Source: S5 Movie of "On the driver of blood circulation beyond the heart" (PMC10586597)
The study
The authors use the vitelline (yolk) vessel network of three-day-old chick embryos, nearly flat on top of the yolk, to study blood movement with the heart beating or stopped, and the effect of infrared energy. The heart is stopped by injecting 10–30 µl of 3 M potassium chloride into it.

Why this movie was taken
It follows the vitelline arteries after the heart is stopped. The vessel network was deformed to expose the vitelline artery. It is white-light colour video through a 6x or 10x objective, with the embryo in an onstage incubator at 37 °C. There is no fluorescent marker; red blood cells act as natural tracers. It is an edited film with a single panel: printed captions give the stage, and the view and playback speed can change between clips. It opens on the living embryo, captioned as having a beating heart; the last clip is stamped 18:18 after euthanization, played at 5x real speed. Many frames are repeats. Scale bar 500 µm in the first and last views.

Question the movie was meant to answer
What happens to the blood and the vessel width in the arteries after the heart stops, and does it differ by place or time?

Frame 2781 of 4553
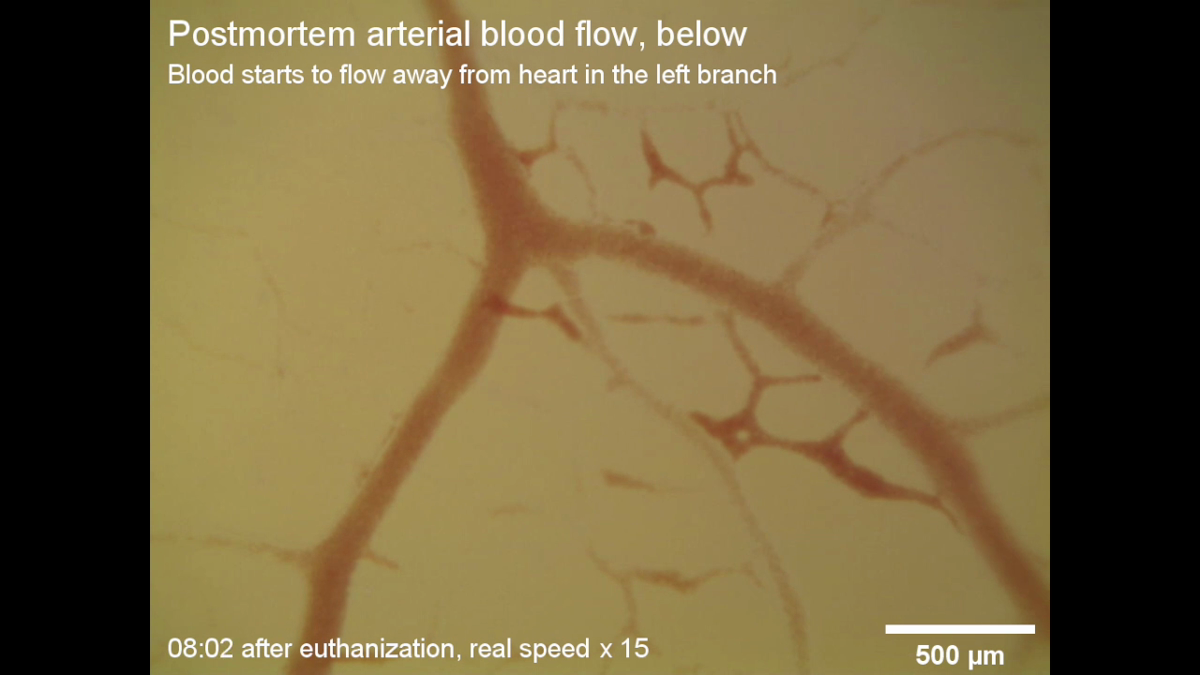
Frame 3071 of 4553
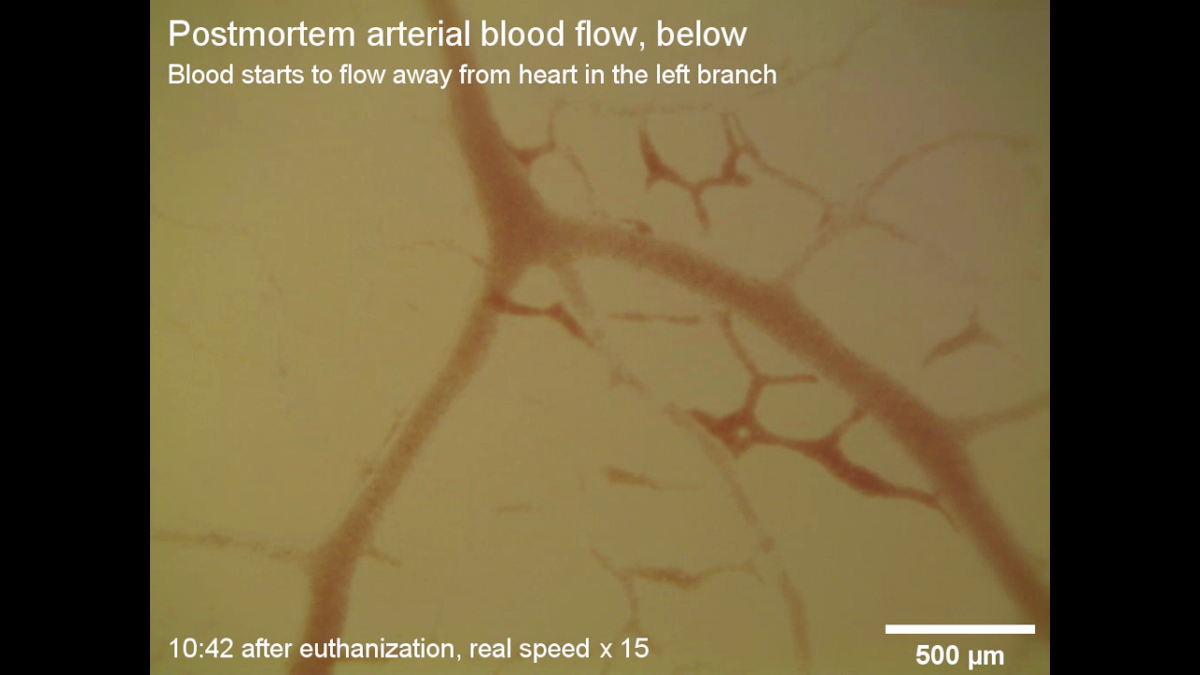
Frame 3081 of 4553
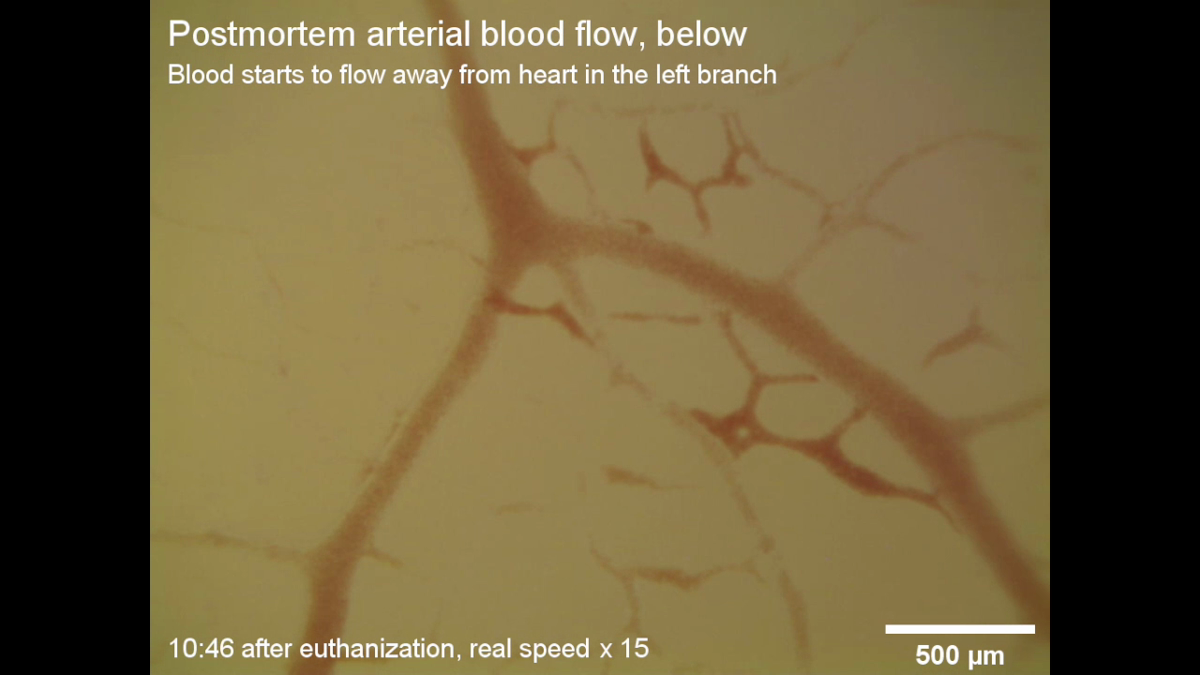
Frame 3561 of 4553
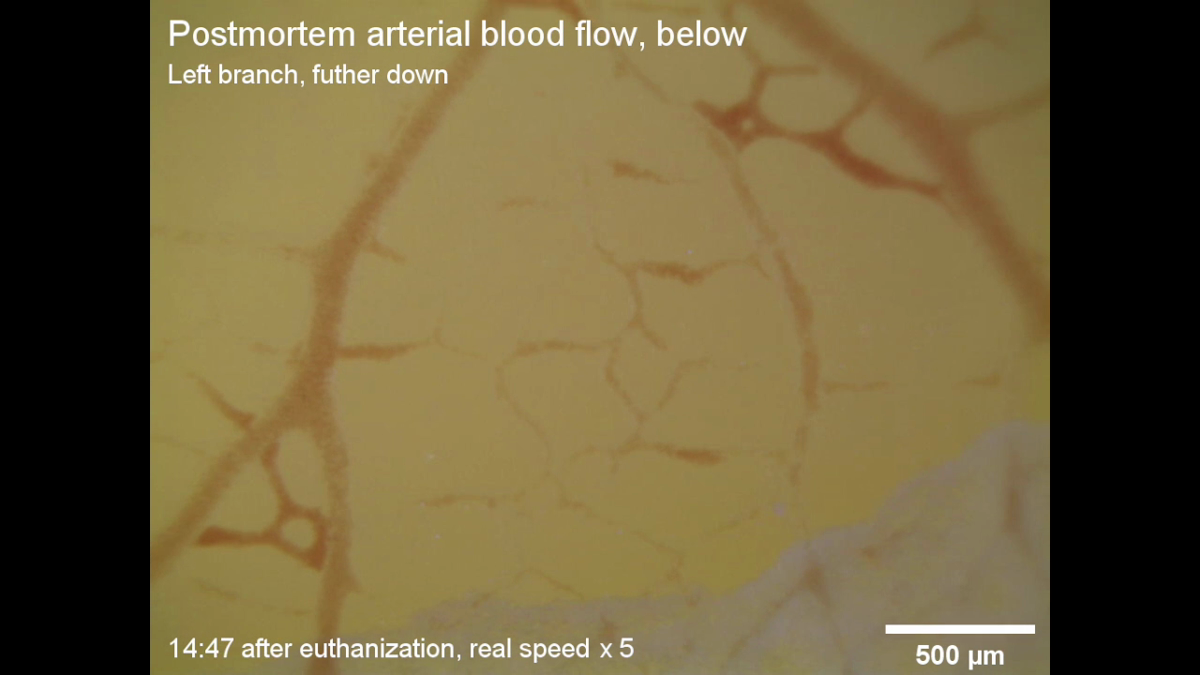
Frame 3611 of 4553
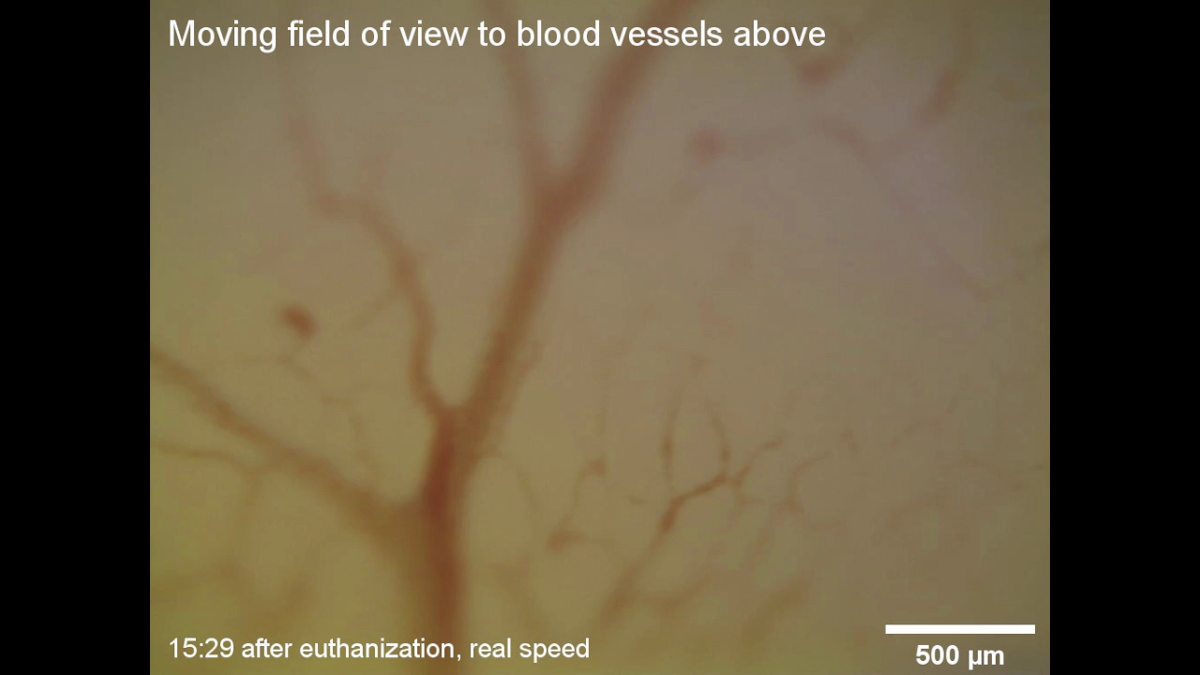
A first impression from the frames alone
Sister limbs run in opposite directions, so one limb feeds the other. The limb beside the stalled mesh creeps toward the junction while its sister runs outward, and the trunk moves too slowly and in the wrong direction to supply it. This lasts about 6 min. Two limbs sharing one junction pressure need different distal pressures for this to happen. The distal beds must therefore differ in recoil, constriction, height or some local drive. Without a pump the network behaves as a bypass between two capillary territories, which simple equalisation to one resting pressure does not readily predict for so long.

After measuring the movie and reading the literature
Sister arteries flow oppositely after the heart stops
At one artery fork in one chick embryo, minutes after the heart was stopped, blood drifted back toward the fork in one branch while it ran outward in the sister branch, clearly for about two and a half minutes and probably for about six.

First, what could not be tested: no tilt, surface height, pressure or distal-bed tracing exists in these films, so the cause stays open. No calls remained to open the last figures and reviewer files.

When the heart of this embryo stops, arterial blood first creeps back toward the heart in both limbs of the fork, and direction then returns one vessel at a time. I checked whether the two sister limbs ran in opposite directions. At this one fork (1 of 1, one embryo) they did. In registered kymographs the left limb turns outward at about 07:02. The right limb, beside the stalled mesh, is inward in every segment above a shuffled null from about 10:18, slows smoothly through zero at about 12:57, then runs outward. So opposition is firm for about two and a half minutes. The claimed six minutes is probable: the right limb is inward before and after a gap, but between about 06:30 and 09:00 it is not resolved, and a time gap lies near 09:30.

The trunk claim needs correction. It runs heartward only until about 11:18, then joins the right limb in feeding the left. In four windows from 11:30 to 12:42 the inflows match proximal left outflow within about 10%, the right giving roughly half to two thirds (hand arithmetic). Other left segments give ratios of 0.7 to 1.5, and three earlier windows do not balance at all, so the share is approximate. The right limb does not narrow while donating, so its blood comes from beyond the view.

In S4, probably another embryo, one of two neighbouring daughters of an artery turns inward while the other and the parent stay outward. This resembles the finding but is not one shared fork, and a second fork there was unresolved.

The likeliest cause is ordinary: two beds with different recoil and outflow resistance relax at different rates through a shared fork. The limb itself needs very little pressure, so the first reader's view that equalisation does not predict this is not supported. Against simple emptying, the right limb sped up early, and the left column narrowed about 30%. Height and constriction remain live rivals.

The authors' captions already mark left-first return, and their text describes periphery-to-heart return; Figs 3, 4 and 9 do not plot this. The source is the only paper I opened. What is left as new is branch-wise timing, the trunk turning before the right limb, and an approximate sister-to-sister share, at one fork. Vascular steal, seen only as an abstract, is the nearest idea.

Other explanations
1. Gravity, surface height or deformation of the tissue (about 17%, untested). For: network deformed for this movie, about 23 px of drift before frame 2700, and tiny heads suffice. Against: drift is under 10 px afterwards while both limbs keep changing, and no jump accompanies the reversals.
2. Constriction or dilation of an artery or bed as main driver (about 13%, untested). For: right middle column narrows 40 to 34 px by about 2809 as its flow speeds up; left narrows later. Against: right limb is stable or wider while it donates; what narrows is the blood column, not a proven wall.
3. Authors' surface-driven flow with unequal local drive (about 3%, untested). For: pictures cannot exclude it. Against: their taper rule alone gives the same sign in both limbs.
4. Drift, splicing or aliasing (about 2% for 3025-3345, where streaks are continuous, registered and above null). A live concern for 2593-2977, where sampling is too coarse and a time gap is likely.

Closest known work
Nearest paper OPENED: PMC10586597 (source). Same: same movie, staggered return of outward flow captioned left then both. Left as new: measured speeds and reversal times per branch, trunk turning about 1.6 min before the right limb, and an approximate flow share from the sister limb.
NOT opened, abstract openings from search only, so leads and not tests: PMC12028601 (arterial and venous steal; flow diverted between territories by outflow pressure; living stenosed circulation), PMC9270315 (three-node network model, oscillation from unequal resistances; theory), PMC12495131 (zero-flow pressures after arrest in pigs; pressure, not branch direction), PMC2866318 (chick vitelline artery ligation; no arrest). Eight searches were run; older print on postmortem flow was not reachable.

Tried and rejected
Two velocity runs were void because kymograph axes were swapped; fixed in a check. Right-limb speed at 2593-2881 was not recovered. The final S5 view could not be measured because registration to the earlier path failed; outward flow there rests on the captions. The upper S5 arteries (3841-4031) were not measured. The first S4 kymograph was unregistered, redone in 20 and 26; the lower daughter gave two outlying fits at the longer lag. The scripted flow balance did not run (call limit), so balance and pressure figures are hand arithmetic. My earlier draft overstated three things, corrected here: firm opposition from 09:10, a gap-free clip, and ten searches.

